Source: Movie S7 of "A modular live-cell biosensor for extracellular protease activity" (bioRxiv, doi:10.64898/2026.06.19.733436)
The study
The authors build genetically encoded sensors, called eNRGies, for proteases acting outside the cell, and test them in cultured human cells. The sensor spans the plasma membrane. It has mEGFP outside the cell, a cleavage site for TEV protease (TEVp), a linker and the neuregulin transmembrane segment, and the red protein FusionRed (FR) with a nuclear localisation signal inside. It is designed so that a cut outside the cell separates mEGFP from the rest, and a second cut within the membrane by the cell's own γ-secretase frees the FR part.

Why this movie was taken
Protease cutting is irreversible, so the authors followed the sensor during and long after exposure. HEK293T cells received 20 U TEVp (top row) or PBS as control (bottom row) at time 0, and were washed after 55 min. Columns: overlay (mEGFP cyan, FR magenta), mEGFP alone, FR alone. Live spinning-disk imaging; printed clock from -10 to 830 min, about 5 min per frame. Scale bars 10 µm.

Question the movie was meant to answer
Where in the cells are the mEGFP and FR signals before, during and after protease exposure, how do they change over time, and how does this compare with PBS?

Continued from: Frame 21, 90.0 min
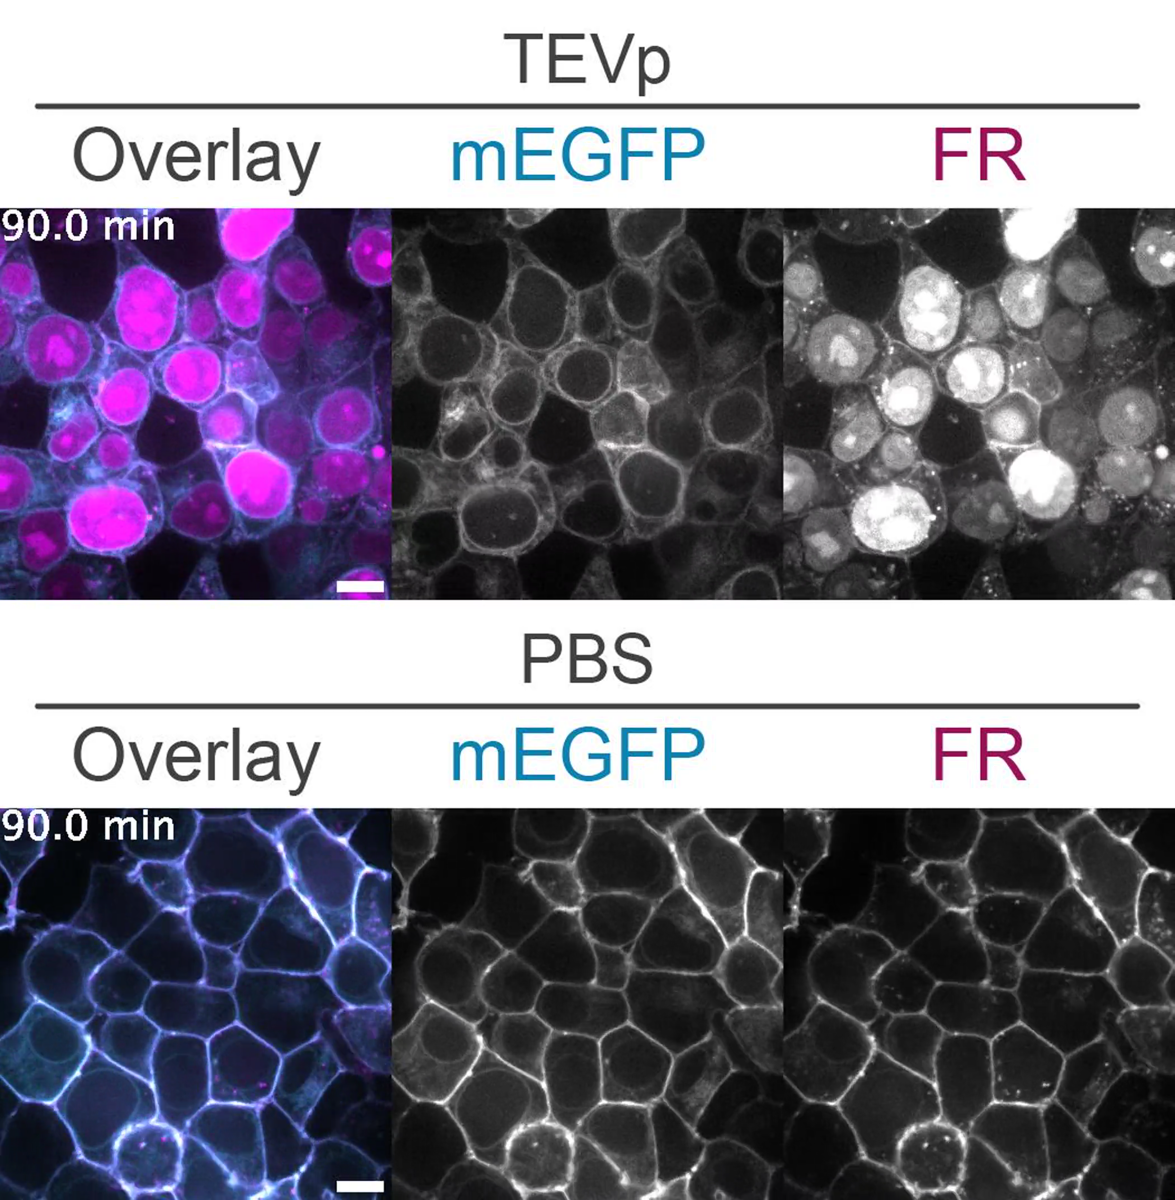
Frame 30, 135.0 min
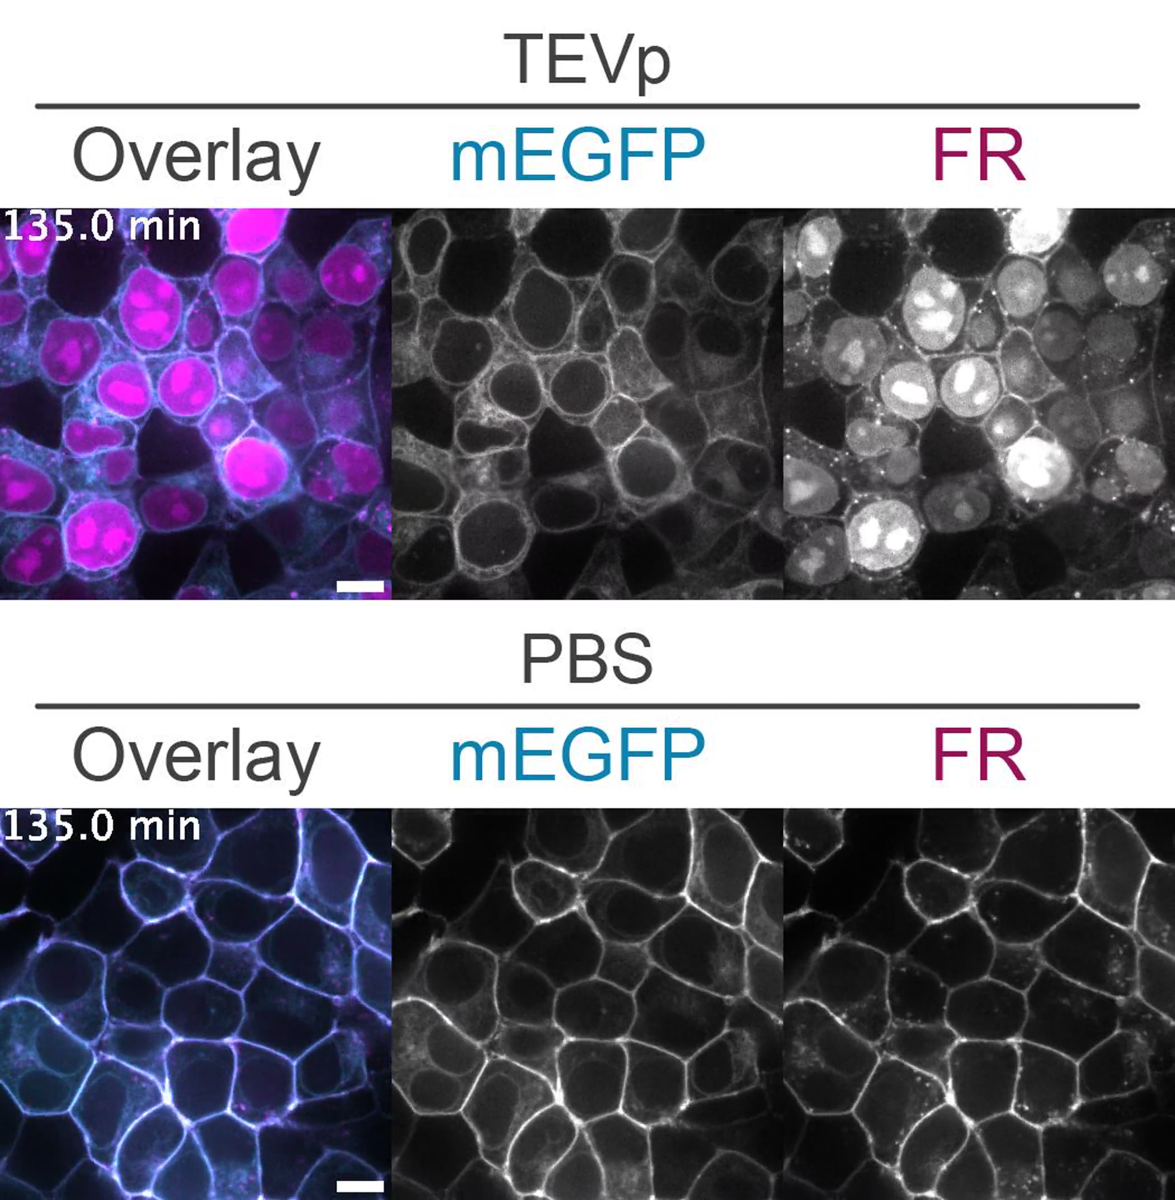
The TEVp cells keep restocking their surface while the nuclear record of the cut begins to fade. Thin outlines carrying both mEGFP and FR now appear around more cells, as expected for intact sensor arriving without protease, though they remain much fainter than PBS borders. The junction that brightened first is no longer exceptional, and the Golgi-like mEGFP cluster gradually disperses; export would explain this, but so would movement out of focus. ER-like mEGFP persists, so the supply is not exhausted.

Several of the strongest nuclei drop below display saturation, and their nucleoli become distinct again. With little new FR being released, degradation and dilution probably now exceed import, though bleaching or focus may contribute. One nucleus becomes indented, probably through ordinary deformation or a changed section plane.

PBS cells retain doubly marked borders and dark nuclei as two of them go through mitosis. The cell that was round at 90 min relaxes into an oval from about 110 min and shows curved, re-forming nuclear membranes by 130 min. A second rounds from about 95 min, stays round and beaded to 125 min, and has a smaller outline with curved internal membranes by 130–135 min. I cannot identify either sister with certainty, but both cells leave mitosis with FR-poor nuclei.

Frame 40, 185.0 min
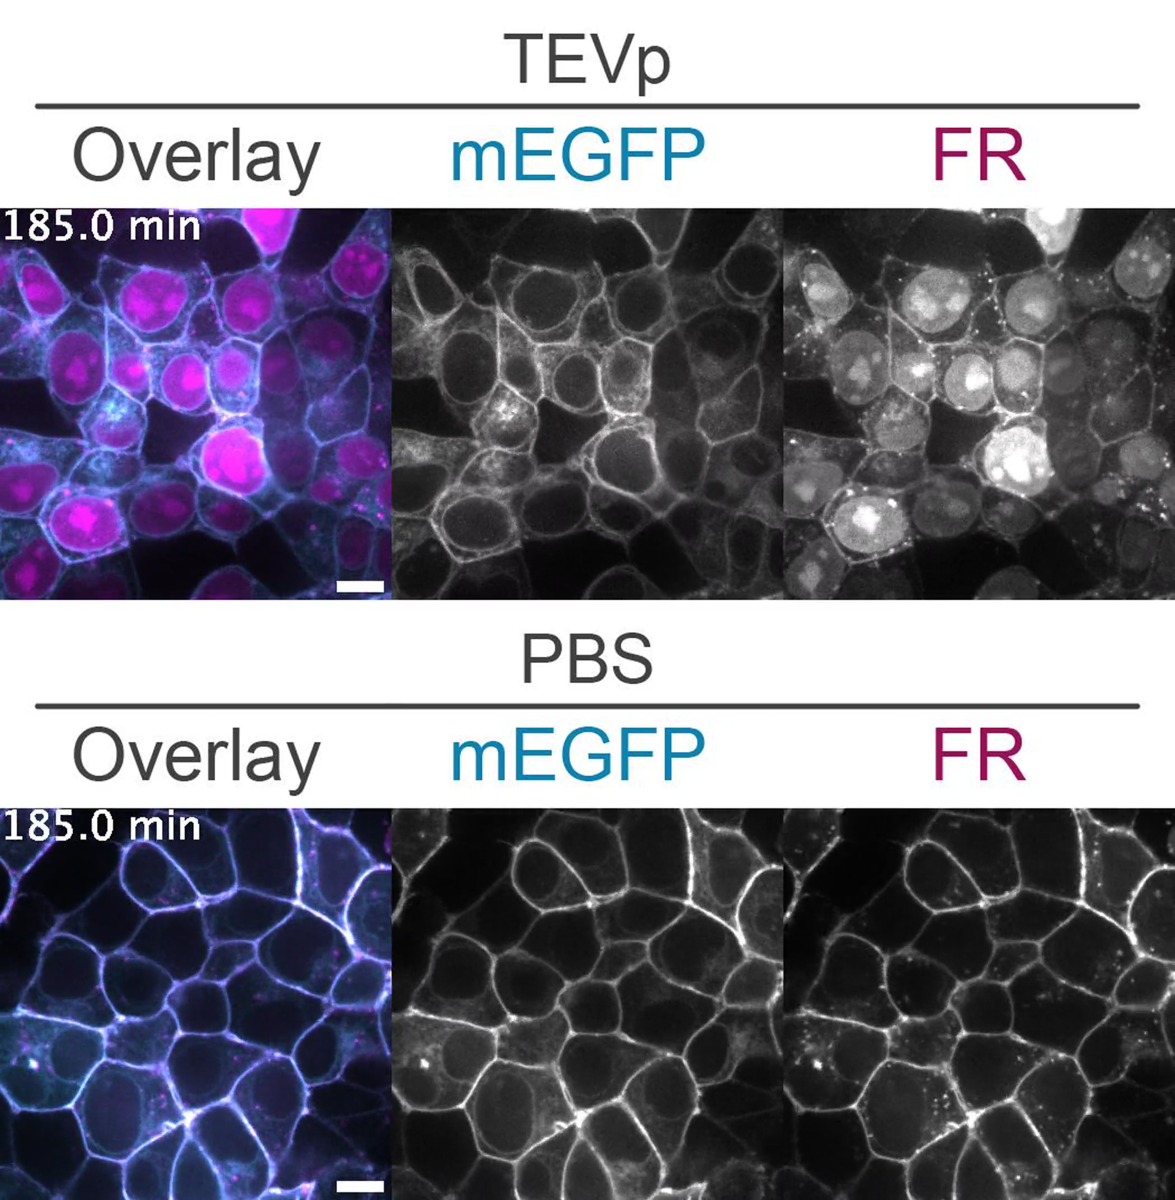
The TEVp cells continue to rebuild a surface pool of intact sensor while nuclear FR from the earlier cut declines. mEGFP and FR strengthen together along contacts between central cells and around the strong expressers, with no new rise in nuclear FR, as expected if the delivered sensor now stays uncut. Restocking is still partial and uneven, since many outlines remain fainter than PBS borders.

Several bright nuclei fade gradually, nucleoplasm and nucleoli alike, while the strongest remain near display saturation. FR turnover probably outweighs residual release, but one central nucleus also shrinks in profile, so its loss is partly movement through the focal plane.

A juxtanuclear, Golgi-like mEGFP cluster brightens beside the indented nucleus. This fits continued secretory traffic and, if it is the cluster that dispersed earlier, weakens export as the sole explanation for that loss.

PBS cells rearrange but keep doubly marked borders and dark nuclei. One gains bright puncta containing both markers from about 160 min, perhaps internalised intact sensor.

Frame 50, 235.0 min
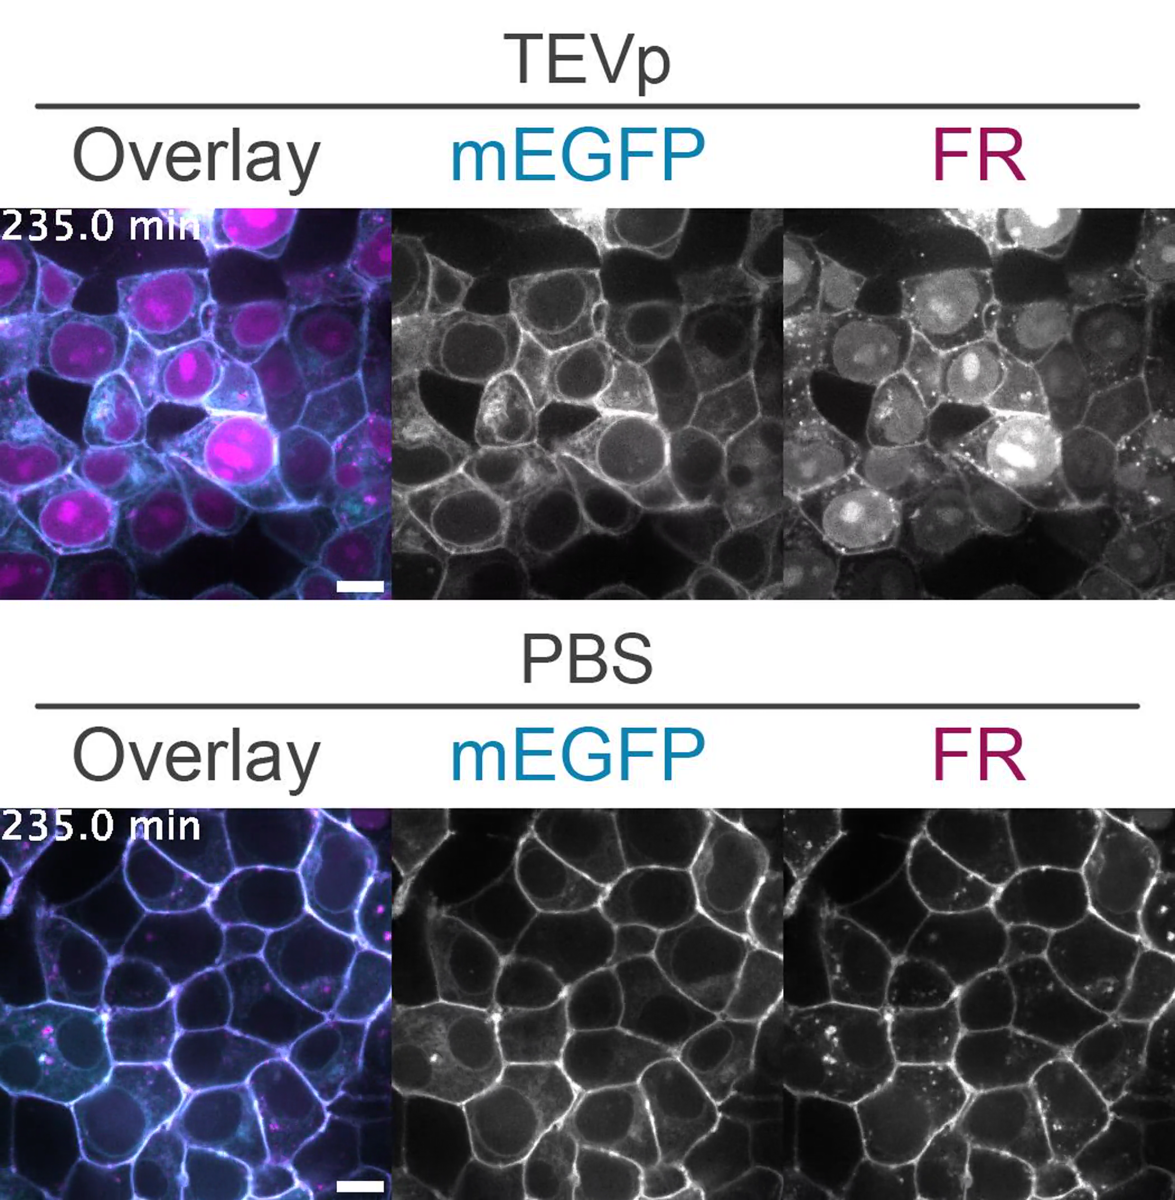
The TEVp cells now carry substantially more intact sensor on their surface while their nuclear FR keeps falling, so the two locations report different times: the border shows sensor delivered since washout, the nucleus the earlier cut. mEGFP and FR strengthen together around most cells, and the strong expresser's contacts approach PBS brightness. Supply probably scales with expression, because weaker expressers still have thin outlines.

Nuclear FR declines across many cells, and even the strongest central nucleus shows nucleoli distinct from its nucleoplasm by 235 min. Turnover without much new release remains the likeliest cause. Two small central nuclei disappear, one by 195 min and the other shrinking until about 210 min; these losses are too fast and local for degradation, so the nuclei probably left the focal plane. The indented nucleus still curves around its Golgi-like mEGFP cluster.

PBS cells keep dark nuclei and doubly marked borders. More cytoplasmic puncta appear, many FR-rich with little mEGFP, consistent with internalised sensor reaching acidic endolysosomes rather than protease cutting.

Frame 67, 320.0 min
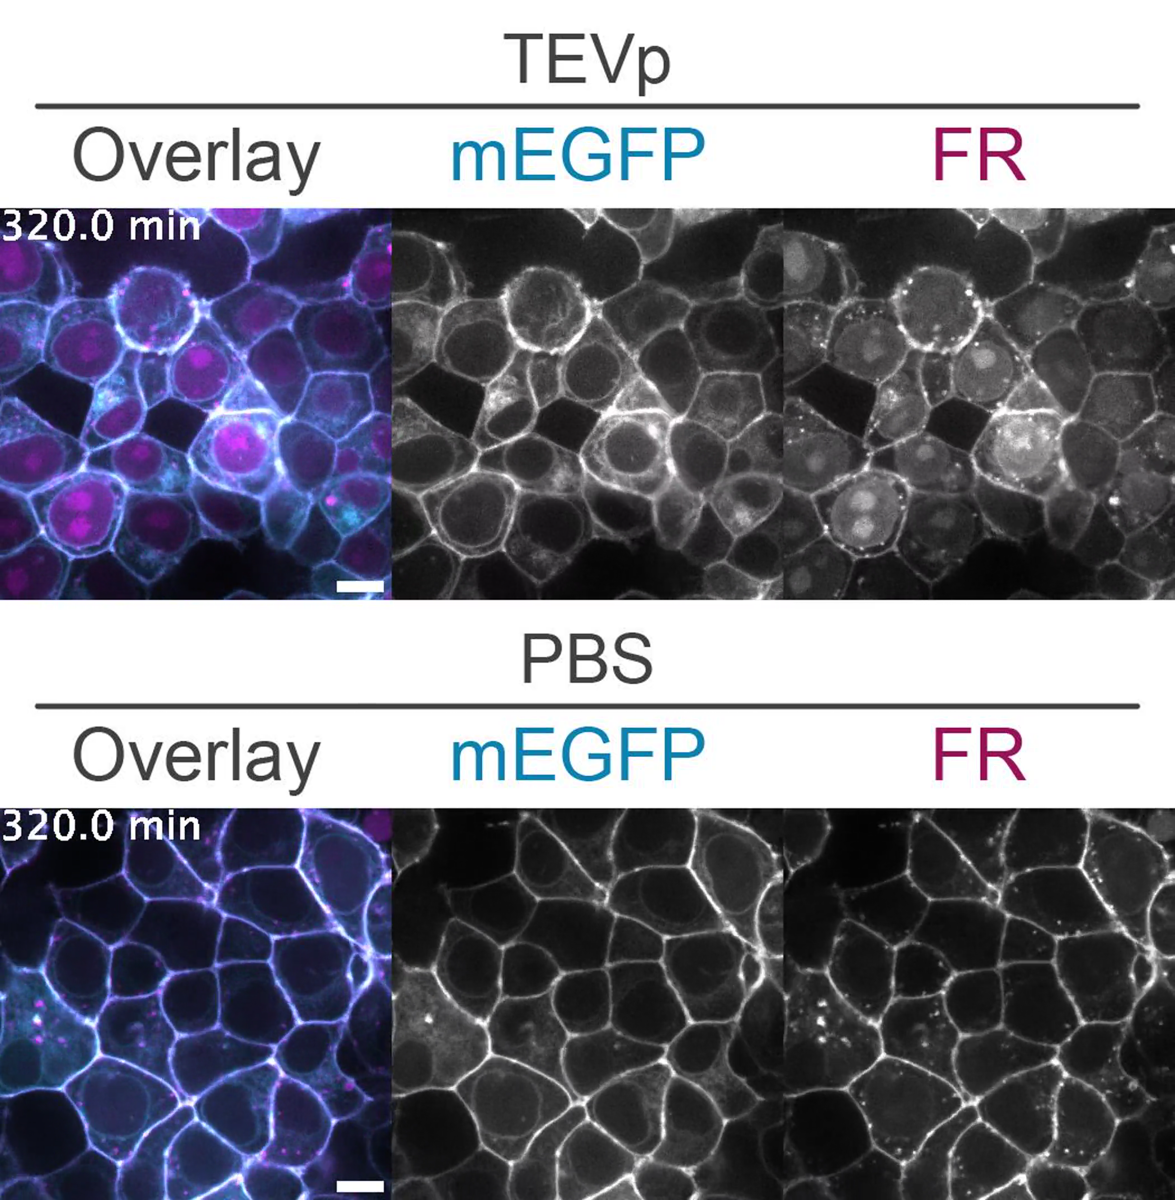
The TEVp cells continue to restock intact sensor while the FR record fades, and one of them now appears to enter mitosis. At 305 min this cell still has a distinct FR-filled nucleus, though its nucleoli had already become indistinct over the previous half hour or so. By 320 min it is round, and its FR is dimmer and spread through the cell with no nuclear boundary. Nuclear envelope breakdown would explain this abrupt release, which is separate from the slow FR decline elsewhere. Its bright rim carries mEGFP and FR, but rounding may concentrate membrane, so that is not necessarily faster delivery.

Elsewhere, doubly marked outlines extend around more weak expressers. The strong expresser's nuclear FR falls, but its nucleus also shrinks in profile and a Golgi-like mEGFP cluster appears beside it, so a changed section plane or nuclear shape contributes alongside turnover.

PBS cells rearrange, keeping bright borders, dark nuclei and FR-rich puncta, as expected for ongoing endocytosis without cutting.

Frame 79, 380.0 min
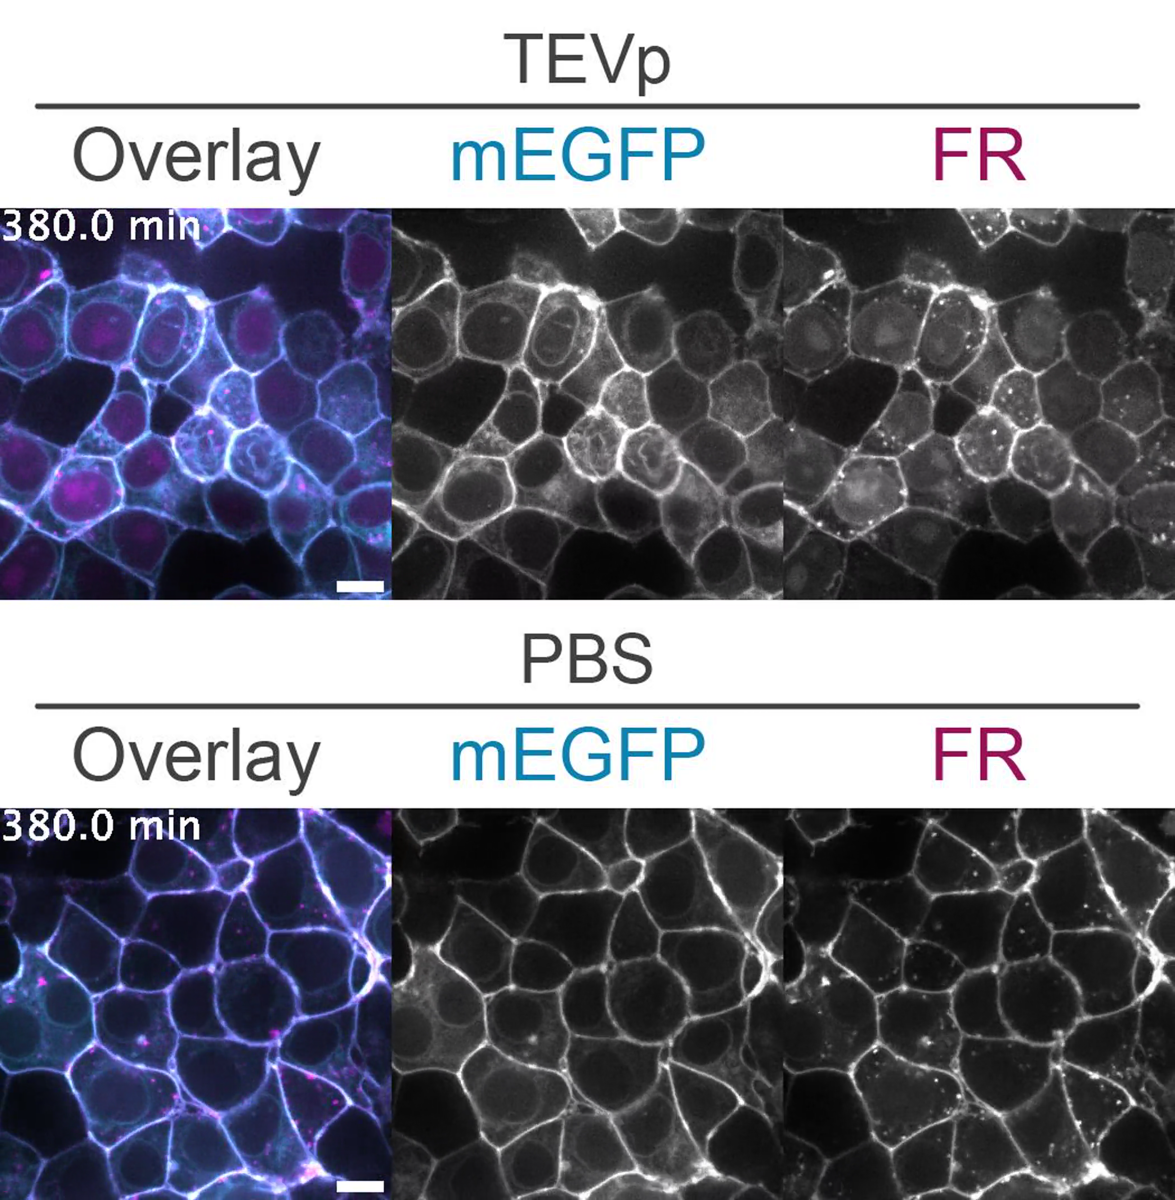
Cell division now erases part of the nuclear record much faster than turnover does. The TEVp cell that was round at 320 min divides first: by 340–345 min a small daughter pinches off on its free side while the larger one elongates. The larger daughter has a smooth mEGFP-marked nuclear outline by 380 min, but its nuclear FR is only about half the mother's level before mitosis. The strong expresser follows. It still holds FR in its nucleus at 330 min, but its nuclear boundary breaks down by 335–340 min and FR spreads through the round cell. It pinches into two by about 370 min, and the daughters at 380 min contain curved internal membranes marked by mEGFP, probably ER and re-forming envelope. Neither has yet regained a bright FR nucleus. Re-import may follow, but FR lost to degradation before division would not return.

Elsewhere, nuclear FR keeps fading while doubly marked borders strengthen, reaching in this plane roughly half the signal lost during exposure. PBS nuclei stay dark; one central cell loses its nuclear outline at about 370 min and is round by 380 min, probably in mitosis.

